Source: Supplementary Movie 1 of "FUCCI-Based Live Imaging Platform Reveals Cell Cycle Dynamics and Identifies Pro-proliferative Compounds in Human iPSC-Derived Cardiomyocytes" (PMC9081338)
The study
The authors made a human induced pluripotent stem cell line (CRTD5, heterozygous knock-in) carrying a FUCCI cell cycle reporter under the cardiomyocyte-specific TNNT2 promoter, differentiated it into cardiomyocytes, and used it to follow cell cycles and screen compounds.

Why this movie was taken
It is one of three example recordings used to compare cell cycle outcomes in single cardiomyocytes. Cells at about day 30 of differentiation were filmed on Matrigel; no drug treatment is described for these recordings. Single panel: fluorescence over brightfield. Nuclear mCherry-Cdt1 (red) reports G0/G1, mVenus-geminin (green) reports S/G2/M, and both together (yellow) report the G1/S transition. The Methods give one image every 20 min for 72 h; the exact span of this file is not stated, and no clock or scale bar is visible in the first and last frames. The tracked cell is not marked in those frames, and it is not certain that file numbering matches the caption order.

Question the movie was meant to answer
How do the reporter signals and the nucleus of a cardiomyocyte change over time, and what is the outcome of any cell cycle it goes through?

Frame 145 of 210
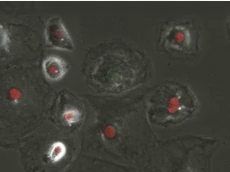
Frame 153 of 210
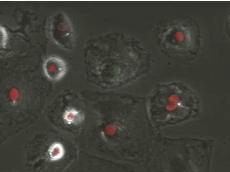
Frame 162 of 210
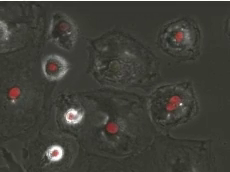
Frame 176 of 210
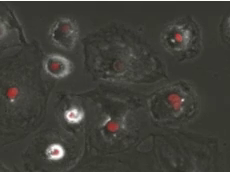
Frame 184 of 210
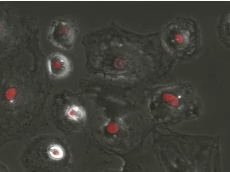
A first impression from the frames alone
Cdt1 returns before geminin has gone, so a second double-positive phase marks exit from the cycle. Seen: around frame 162 the geminin-positive nucleus takes on a muted mixed tone and by 176 only Cdt1 is visible. Known: double-positive signal is normally read as G1/S, and after mitosis geminin is cleared before Cdt1 reappears. Inference: the S-phase ligase for Cdt1 may shut off before APC/C-Cdh1 is fully active. This would give a reporter signature of non-mitotic exit, and automated screens could miscount such a cell as entering S phase. With some Cdt1 probes, a double-positive nucleus can instead mean G2.

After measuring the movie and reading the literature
Red returns before green fades without mitosis
In one heart muscle cell that left its cycle without dividing, the resting-phase marker returned while the replication-phase marker was still fading, with no dark gap such as two cells passing through mitosis showed; the source paper already states and plots this.

What cannot be tested comes first. The movie has no ligase, CDK or DNA-content readout, and no raw channels, so the proposed cause is inference. There is one polyploidizing cell in it.

In that cell (1 of 1), red returns before green has gone. The brightfield is grey, so subtracting the blue channel separates the dyes. Both exceed background at frames 157-162 and 165; green then disappears and red keeps rising to about 25. The rise is steady (r = 0.93), though the number of double-positive frames among 157-165 varies from 3 to 9 with spot placement, median 7. The nucleus passes from green through olive to brown-red, intact and unrounded. At about five grey levels in a compressed file, the order is more secure than the duration, roughly 2-3 h.

Two cells followed through mitosis both show a dark gap. The divider loses green by frame 178 and shows red about 20 frames later; the binucleating cell loses green by 72 and shows red about 14 frames later. One result goes against a simple reading: another Movie 3 cell was weakly double-positive at frames 36-40, just before its green vanished, and the divider was so at one frame. So a weak yellow tone alone does not mark exit. What differs here is red climbing continuously as green fades, with no gap.

The best explanation is exit from S/G2 without mitosis. The caption, 'undergoing polyploidization', and the authors' five-cell average agree. Whether the Cdt1 ligase shuts off before APC/C-Cdh1 is fully active is untested; slow partial APC/C-Cdh1 activation could produce both changes, and the authors propose arrest without APC activation. Slow dye loss, and dilution of dye by mitosis, may contribute.

The finding is not new. The paper states that in polyploid cells 'an increase in the mCherry signal was detected before the loss of mVenus, which dropped slowly', and Fig 2D plots the crossing beside the sharp drops in dividing and multinucleating cells. The reader adds only the caution that a snapshot could label such a nucleus G1/S. The Methods do class double-positive nuclei as yellow, but the screen plots report mVenus+ nuclei and polyploidization is 1.4% of cells, so this is a small, untested point.

Verdict: a real observation in one cell, an untested mechanism, already reported by the authors.

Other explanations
1. Compression or brightfield colour artefact, about 7%: for, blocky chroma, about 5 grey levels, 3-9 of 9 frames depending on placement, and weak overlap in a Movie 3 cell; against, steady rise (r = 0.93) into a strong red nucleus. 
2. Ordinary G1/S entry, under 3%: against, order is green to red; the four cells whose entry was measured run red to green. 
3. Dye maturation or slow mVenus loss, about 15% contribution: cannot be separated here; mitosis also dilutes and disperses dye, which may widen the gap in controls. 
4. Some Cdt1 probe re-expressed in late G2 of any cell, about 8%: for, Movie 3 top cell, red 2.4-3.5 at frames 36-40; against, 2 of 4 late-green windows never double-positive and one had a single frame, and that red was lost rather than continuing to rise. 
5. Bleaching or focus, about 3%: against, red rises as green falls in one nucleus.

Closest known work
Nearest: PMC9081338 (source, opened): same reporter, cell type, order of signals and outcome, averaged over 5 cells. Left as new: nothing in the observation; only the remark that a snapshot could call an exiting cell G1/S. PMC5177773 (opened at FUCCI passages): FUCCI in paclitaxel-induced polyploid giant cancer cells with a truncated endoreplication cycle; different cells and drug, and no Cdt1-before-geminin-loss statement in passages read. PMC12871375 (opened, FUCCI/Cdt1/geminin terms not found): abstract gives p21-driven G2 exit and endocycling; a mechanism lead only. PMC8155957 and PMC1913051 (not opened, search openings): Cdt1 degradation.

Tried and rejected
Red-minus-green maps cannot separate double-positive from double-negative, so blue-subtracted channels were used. My first claim that all late-green cells in Movies 2 and 3 stay red-negative was withdrawn after a check: one Movie 3 cell had seven weak double-positive frames of 32 and the Movie 2 divider one of 29. The Movie 3 top cell nears the frame edge, so its weak red may be edge, compression or real; unresolved. Literature searches found no closer match than the source paper.

